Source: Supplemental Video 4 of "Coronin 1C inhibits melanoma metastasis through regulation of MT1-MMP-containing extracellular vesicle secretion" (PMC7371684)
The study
The authors delete Coronin 1C, an F-actin-binding protein, in a PTEN/BRAF mouse melanoma model and test its role in tumour growth, invasion and metastasis. They also study MT1-MMP, a membrane-type protease that can cleave collagen.

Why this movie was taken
It is part of the MT1-MMP knockdown experiments. One multicellular spheroid of mouse melanoma cells lacking Coronin 1C ("Null" line, from a PBT-1C mouse brain metastasis), expressing shRNA sh1 against MT1-MMP, is embedded in 1 mg/mL rat tail collagen. Single panel, greyscale: bright signal is the cells, probably their TdTomato reporter (channel not stated); the collagen is not labelled. Each frame is a maximum projection of a confocal stack (51 planes across 200 µm). The printed clock runs from 00:00 to 16:00, read as hours:minutes; 97 frames, so about 10 min apart. Scale bar probably 100 µm, as in the matching figure stills; not labelled in the movie.

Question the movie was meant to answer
How do Coronin 1C-null cells depleted of MT1-MMP behave in the collagen around the spheroid over 16 h?

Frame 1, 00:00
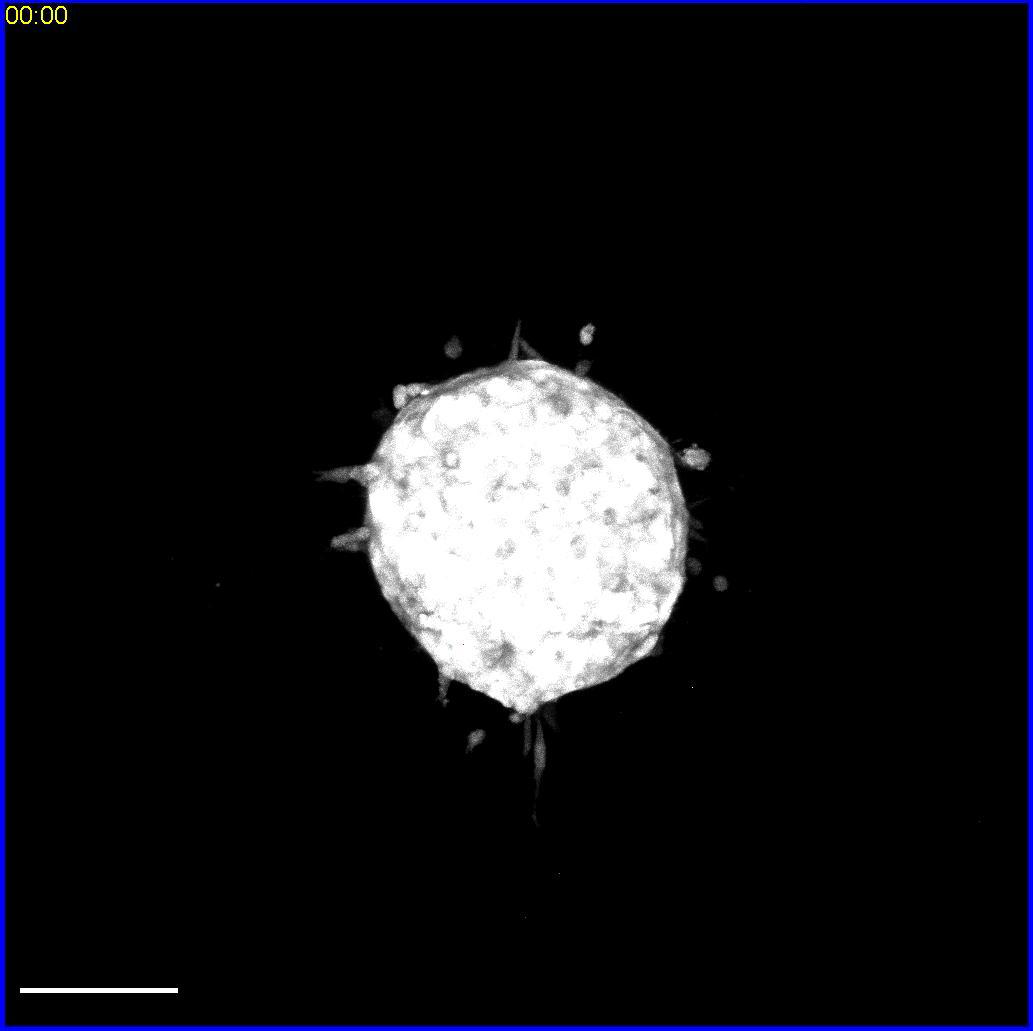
The melanoma cells are packed into a compact spheroid, roughly 200 µm across if the bar is 100 µm, that stands in for a small tumour nodule inside a fibrillar collagen I gel, unlabelled here. To leave, a surface cell must push actin-rich protrusions between fibrils, grip them through integrins, pull with actomyosin, and get its nucleus, the stiffest part, through the mesh. In other invasive cells, MT1-MMP at the plasma membrane cuts collagen and widens those pores. These cells lack Coronin 1C, which binds F-actin and in other work influences Arp2/3-driven actin turnover and membrane trafficking. Knocking down MT1-MMP on top asks how far they can invade with less of this protease.

At the start, the spheroid is cohesive: its edge is smooth, and the outermost cells lie flattened along it, probably held by cell-cell adhesion and cortical tension. Invasion has nevertheless begun at a few sites. Single cells or their processes extend radially as tapered spikes, the longest about 70 µm beyond the edge, so clock zero is not the moment of embedding. Small rounded bodies nearby could be detached cells or dying fragments; one frame cannot separate these, nor show whether the spikes are advancing.

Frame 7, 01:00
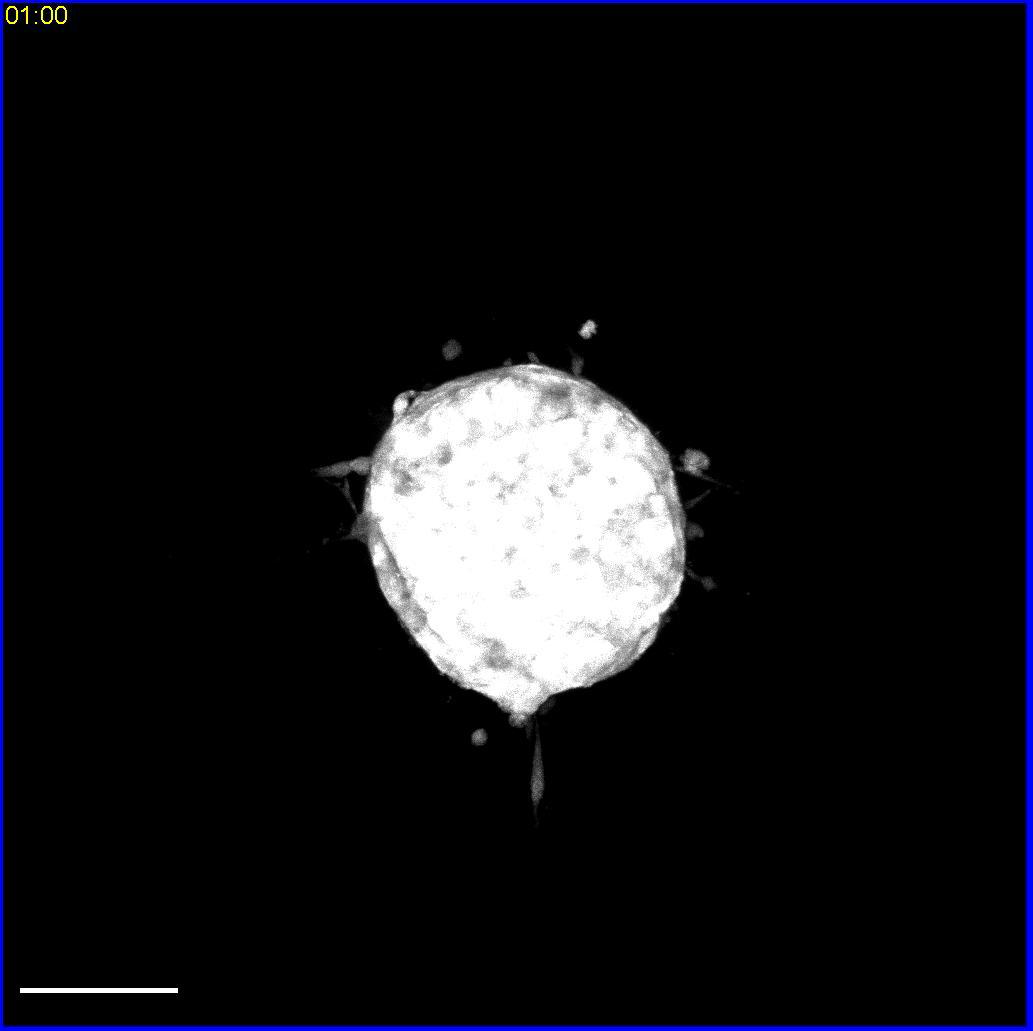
The surface cells are probing the collagen, extending and withdrawing processes, but the spheroid is not yet spreading. The spikes at one pole and on one flank withdraw within about half an hour, while thin new processes reach into the gel on the opposite flank. Such turnover probably reflects actin-driven extension followed by retraction where integrin grip is weak. Protrusion therefore continues despite loss of Coronin 1C and MT1-MMP knockdown.

The longest invader behaves differently: its tip stays about 70 µm out, while its thick part, probably carrying the nucleus, shifts roughly 20 µm outward. This suggests that the anchored front is helping actomyosin bring the body forward through existing pores, or through a path cut by residual protease. A shorter neighbouring process dwindles.

Most of the small rounded bodies barely move, fitting dead or inactive cells, but one now has a thin strand toward the spheroid and is probably alive. The spheroid margin stays smooth and its diameter unchanged, so cohesion still dominates.

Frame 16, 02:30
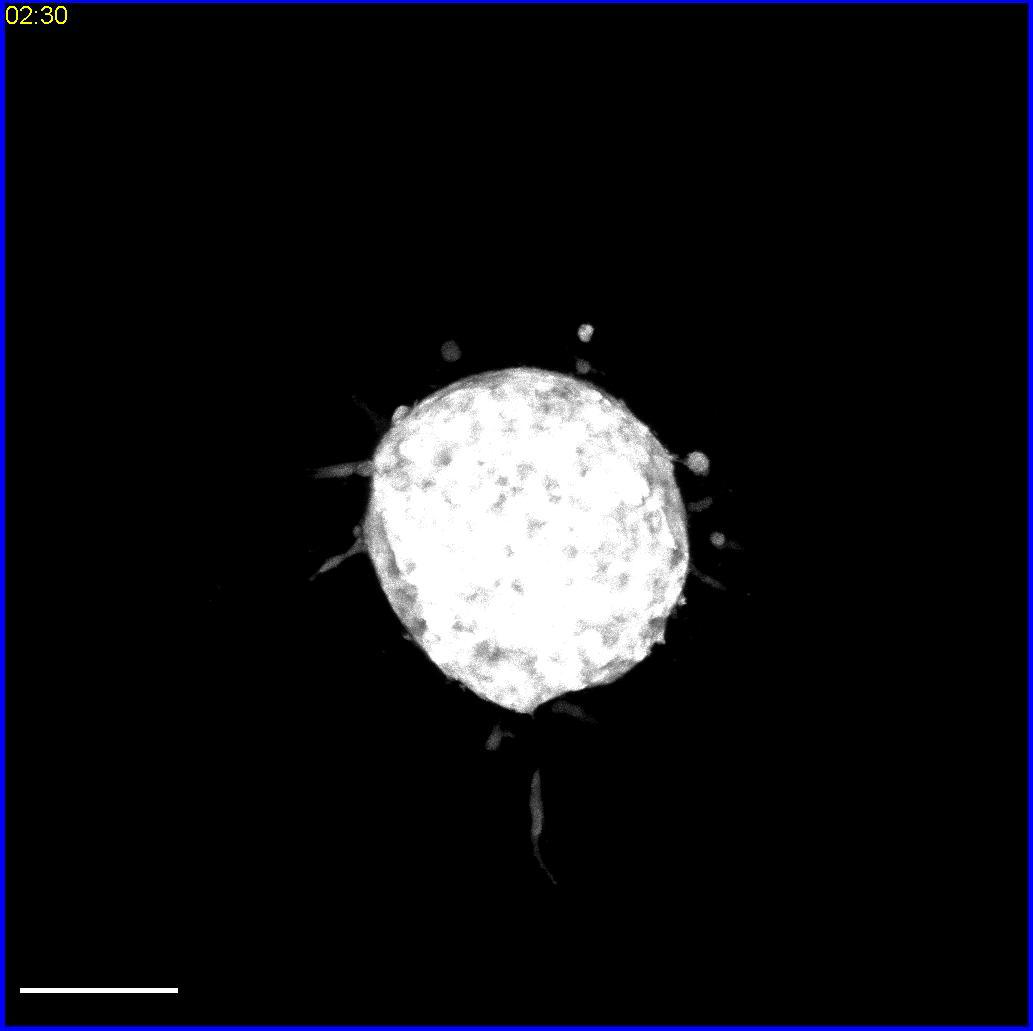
The leading invader has now let go of the spheroid and migrates as a single mesenchymal-like cell. It first extends its front, bringing the tip from about 70 to roughly 110 µm beyond the edge, while its body follows by about 20 µm. Its tail still reaches toward the spheroid at 02:00 but is clear of it by 02:20. Release probably requires actomyosin tension to break rear adhesions and the last cell-cell contact. The thin tip bends sideways, perhaps following a fibril. This cell can therefore move without Coronin 1C and despite MT1-MMP knockdown, whether through existing pores, residual protease or other proteases.

Beside it, a formerly round body becomes angular and extends a short process, so at least this one is a living cell rather than debris. On one flank, a new process briefly forks and then resolves into one spike about 40 µm long, while its neighbour stays put. The spheroid margin does not spread: escape remains individual and sparse.

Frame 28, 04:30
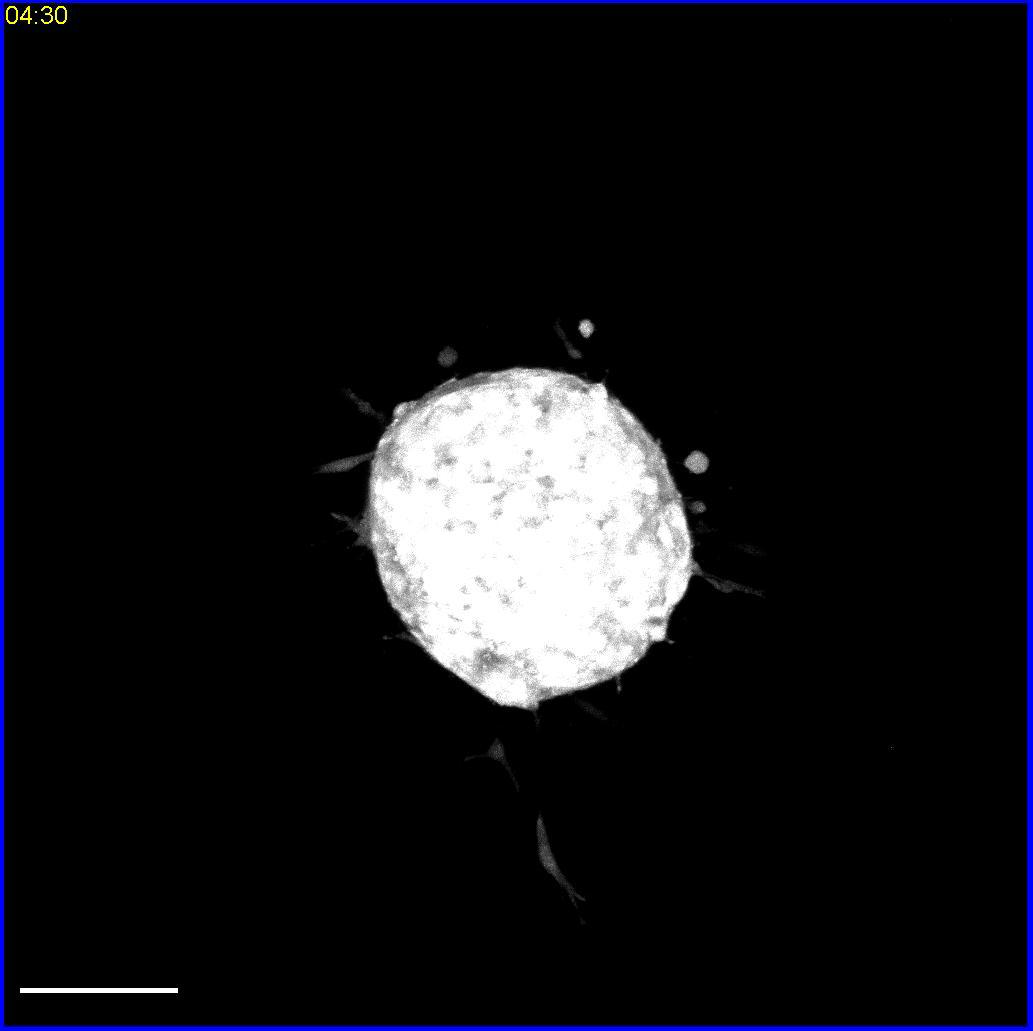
The detached cells are now polarising and moving on their own, and more surface cells have begun probing the gel. The leader crawls about 25-30 µm in 2 h. Its body first catches up with the thin tip by about 03:30, then the front extends again and forks. The body turns along the line the tip took, so the front probably finds a passable gap or fibril that actomyosin then pulls the nucleus through. This fits movement with little MT1-MMP, but does not exclude residual protease.

The neighbouring cell grows a long process toward the leader's tail from 03:50, then a second, yet its body hardly moves: protrusion without traction. Two more rounded bodies elongate, correcting my 01:00 suggestion that most might be dead; several were living cells not yet spread. Others remain round.

On the spheroid, one flank spike retracts and a branched process replaces it, another lengthens on the opposite side, and short spikes appear at new sites. The mass itself does not spread.

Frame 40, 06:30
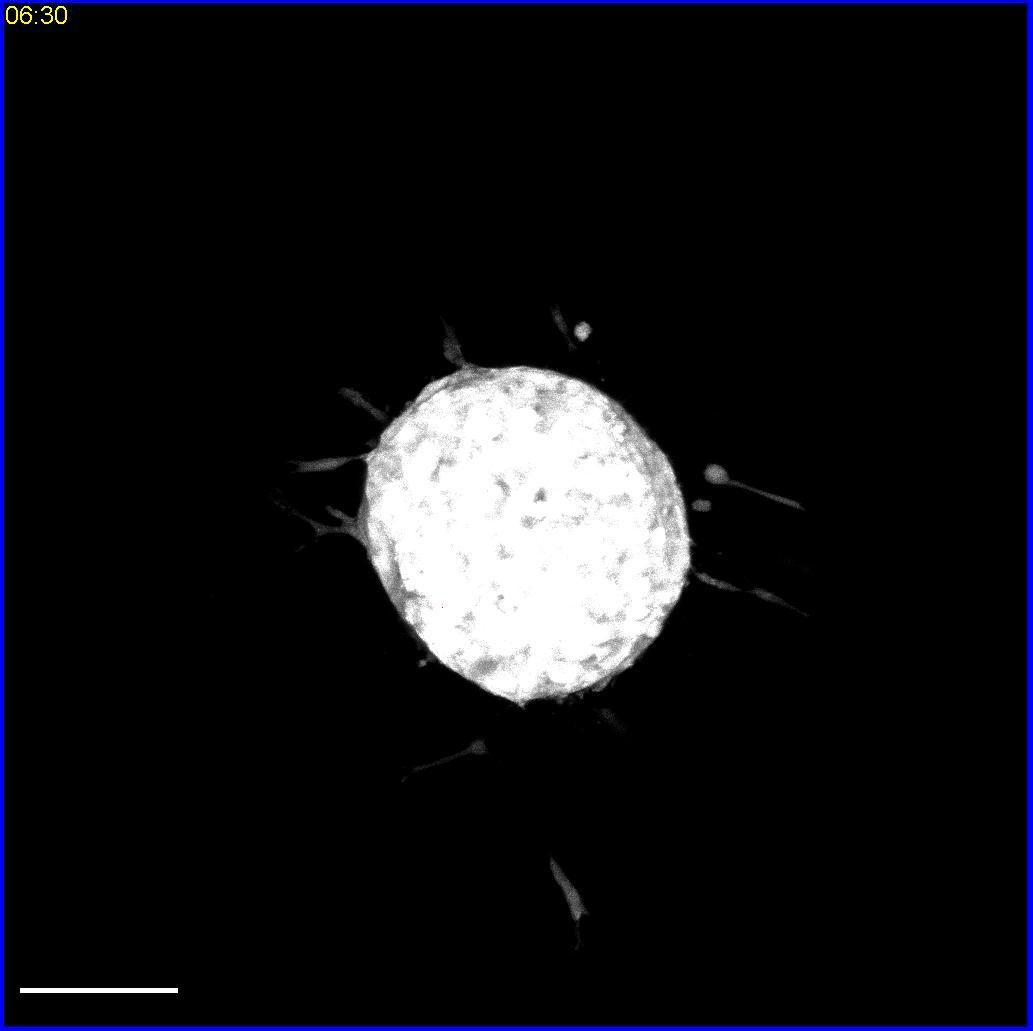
The cells outside the spheroid are switching from rounded to polarised, and the process usually comes before the body moves. The largest rounded cell on one flank starts a thin process by about 05:30 while its body is still nearly spherical. The process is already about 40 µm long by 05:50 and 50-60 µm by 06:30, and the body becomes uneven only as it grows. The body shifts only about 10 µm, so the nucleus probably lags until the front gains integrin grip. Another rounded cell spreads within about 20 min, with processes facing both the gel and the spheroid.

The leader shortens as it crawls: its rear advances about 25-30 µm, its tip about 15 µm, fitting actomyosin contraction. Its neighbour loses the process toward the leader and builds one about 50 µm long in a new direction, so that earlier extension was probably exploratory.

Two surface spikes lengthen, and one branched process extends further. On another flank, a second elongated body lies behind an advancing one, possibly following its path. Short spikes elsewhere retract, and the spheroid's diameter holds: more cells engage the collagen, still individually.

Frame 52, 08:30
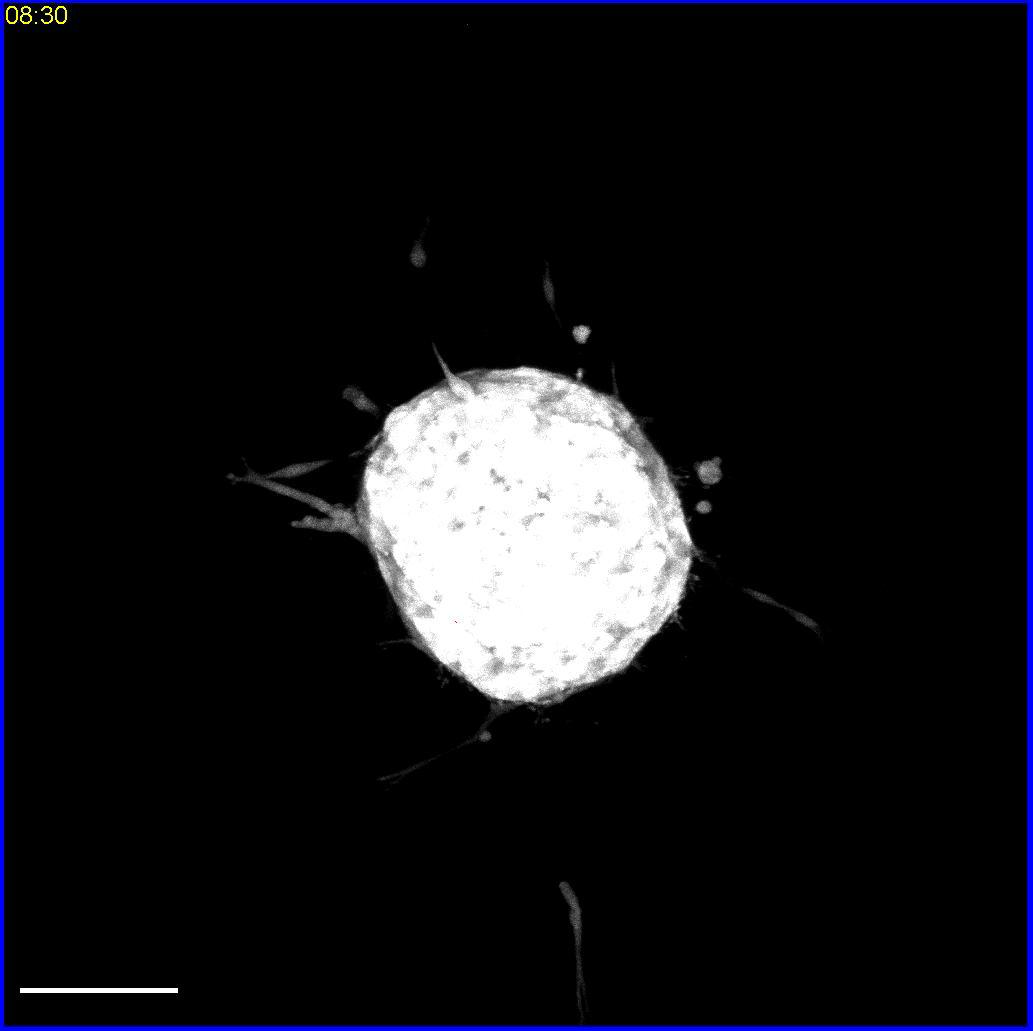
Escape is accelerating at a few exit sites while most of the surface stays sealed. The elongated cell at the top pole breaks contact by 07:10 and its body travels about 65 µm in 2 h, faster than the leader has moved. It keeps a compact body behind a thin front, so here the nucleus passes readily through the gel. By 08:30 a new spike rises near its exit, possibly reusing a path.

On the branched flank, thin processes become thick strands from a shared base. The longest reaches about 100 µm at 07:50, then collapses to about 40 µm by 08:20, while its sister branch gains about 30 µm. Grip on one front probably let the other go.

The leader now stretches: its tip advances at least 45 µm, meeting the edge of the field by about 08:10, its rear only 15 µm. The large rounded cell loses its 60 µm process by 07:30 and blebs, so its polarisation did not last. On the opposite flank, the second body follows the first out, and the pair leaves the margin by 07:50, joined by a thin waist.

There and on the lower flank, a new process from the margin reaches toward the rear of a cell already outside, as if probing the same path. The spheroid's diameter holds.

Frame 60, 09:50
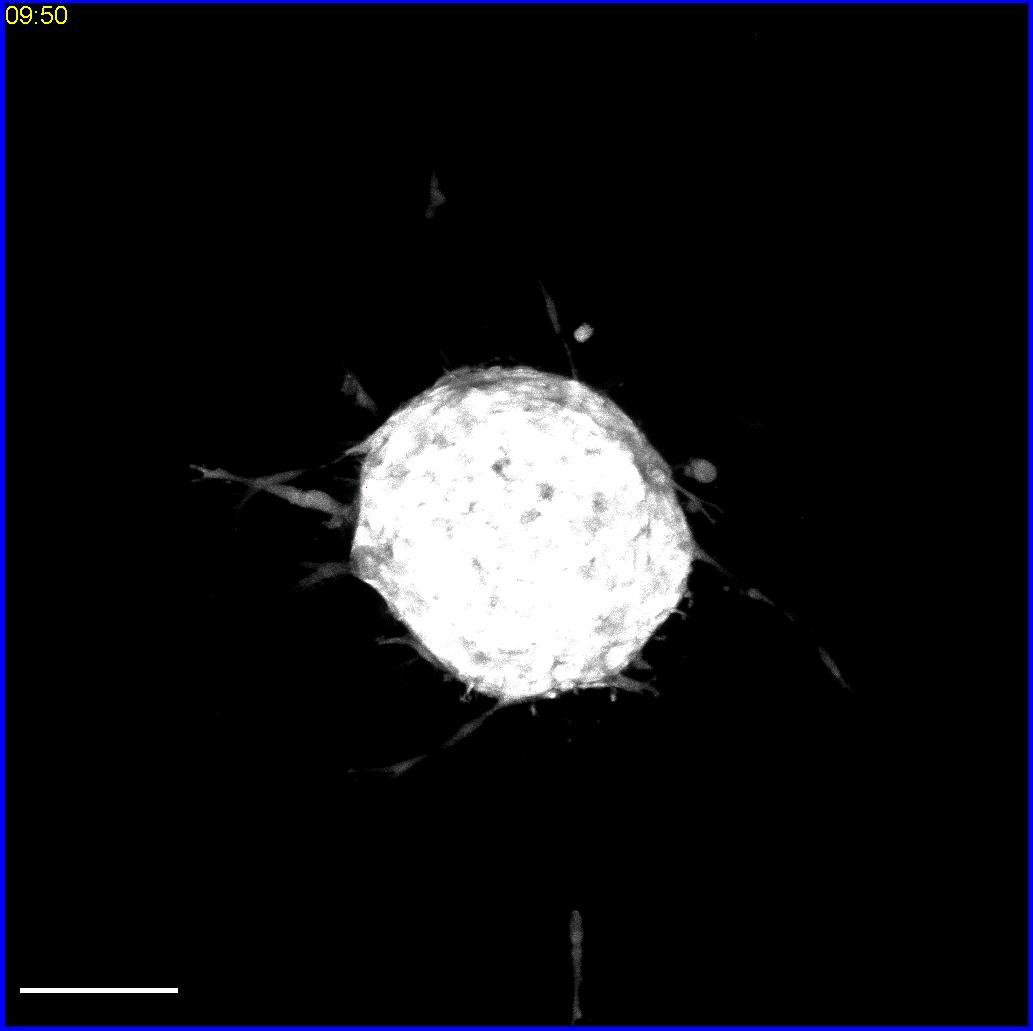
The spheroid is opening more exit sites, and bodies are now following processes out along existing tracks. On the lower flank, the detached cell's body slides roughly 55 µm along the thin process it had already built, whose tip ends only about 20 µm farther out. A second body enters behind it from the margin process that had joined its rear, so by 09:50 the strand carries two swellings with a thin waist. The front had probably gripped before either nucleus moved.

The thickest strand on the branched flank advances about 25 µm. A neighbouring cell that left through its own exit now lies across it in projection. Just below, a new branched process appears, and by 09:40 the margin there is drawn into a point, fitting local traction stronger than surface tension.

The opposite invader's front moves about 35-40 µm, while a second swelling remains behind it. The top-pole escapee covers another 35-40 µm, becoming irregular and branched.

Motility is not always outward: one detached cell slips back about 10 µm, and by 09:50 a thin thread links its rear to the margin, either its own tail or a new process from the spheroid. The new top-pole spike withdraws by 09:40, so my suggestion of path reuse there is unsupported. The mass does not expand, consistent with invasion still limited to individuals and files despite MT1-MMP knockdown.

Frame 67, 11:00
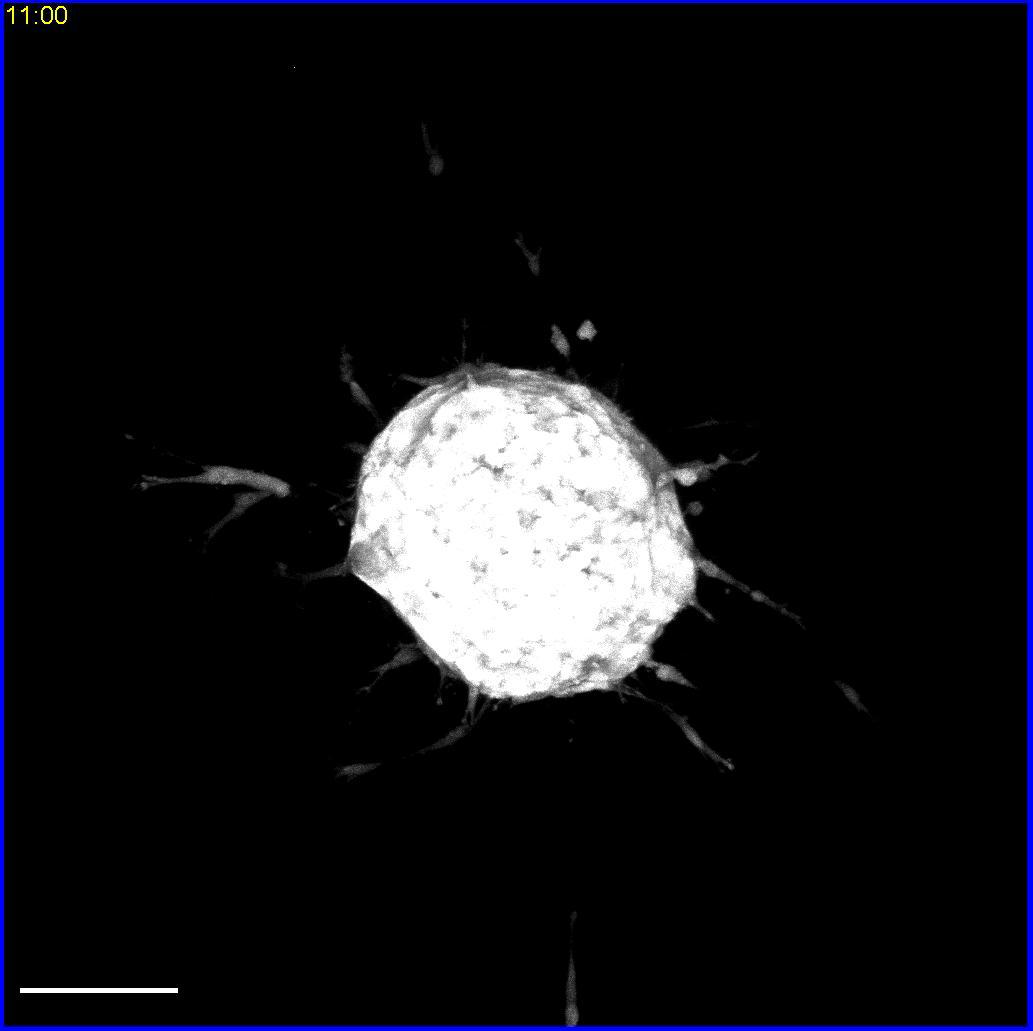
The cells are now leaving the spheroid one behind another, and the thick strand on the branched flank has torn free. It still touches the spheroid at 10:10, parts by 10:20 and by 11:00 leaves a gap of about 40 µm, with a blunt rear behind a forked front. The contractile rear probably releases once the front grips. The arm at its side is the neighbouring cell that left through its own exit: it draws in its rear and lengthens its front while lying across the strand, so the two may only overlap in projection.

Elsewhere the double swellings resolve into separate cells: on the lower flank and behind the opposite invader, the front body moves 20-25 µm away while a second trails on its line. Near the top, the thread that linked a cell's rear to the margin parts from that cell by 10:10-10:20 and stays rooted in the spheroid. A body enters it by 10:40 and is free by 10:50, so it was a follower's front. Reuse of widened or aligned collagen is plausible, without showing whether proteolysis made it.

A new lower-margin strand extends about 65 µm with a thick body in it, and a process reaches outward beside the large rounded cell. The spheroid's diameter holds, so MT1-MMP depletion has not prevented escape here.

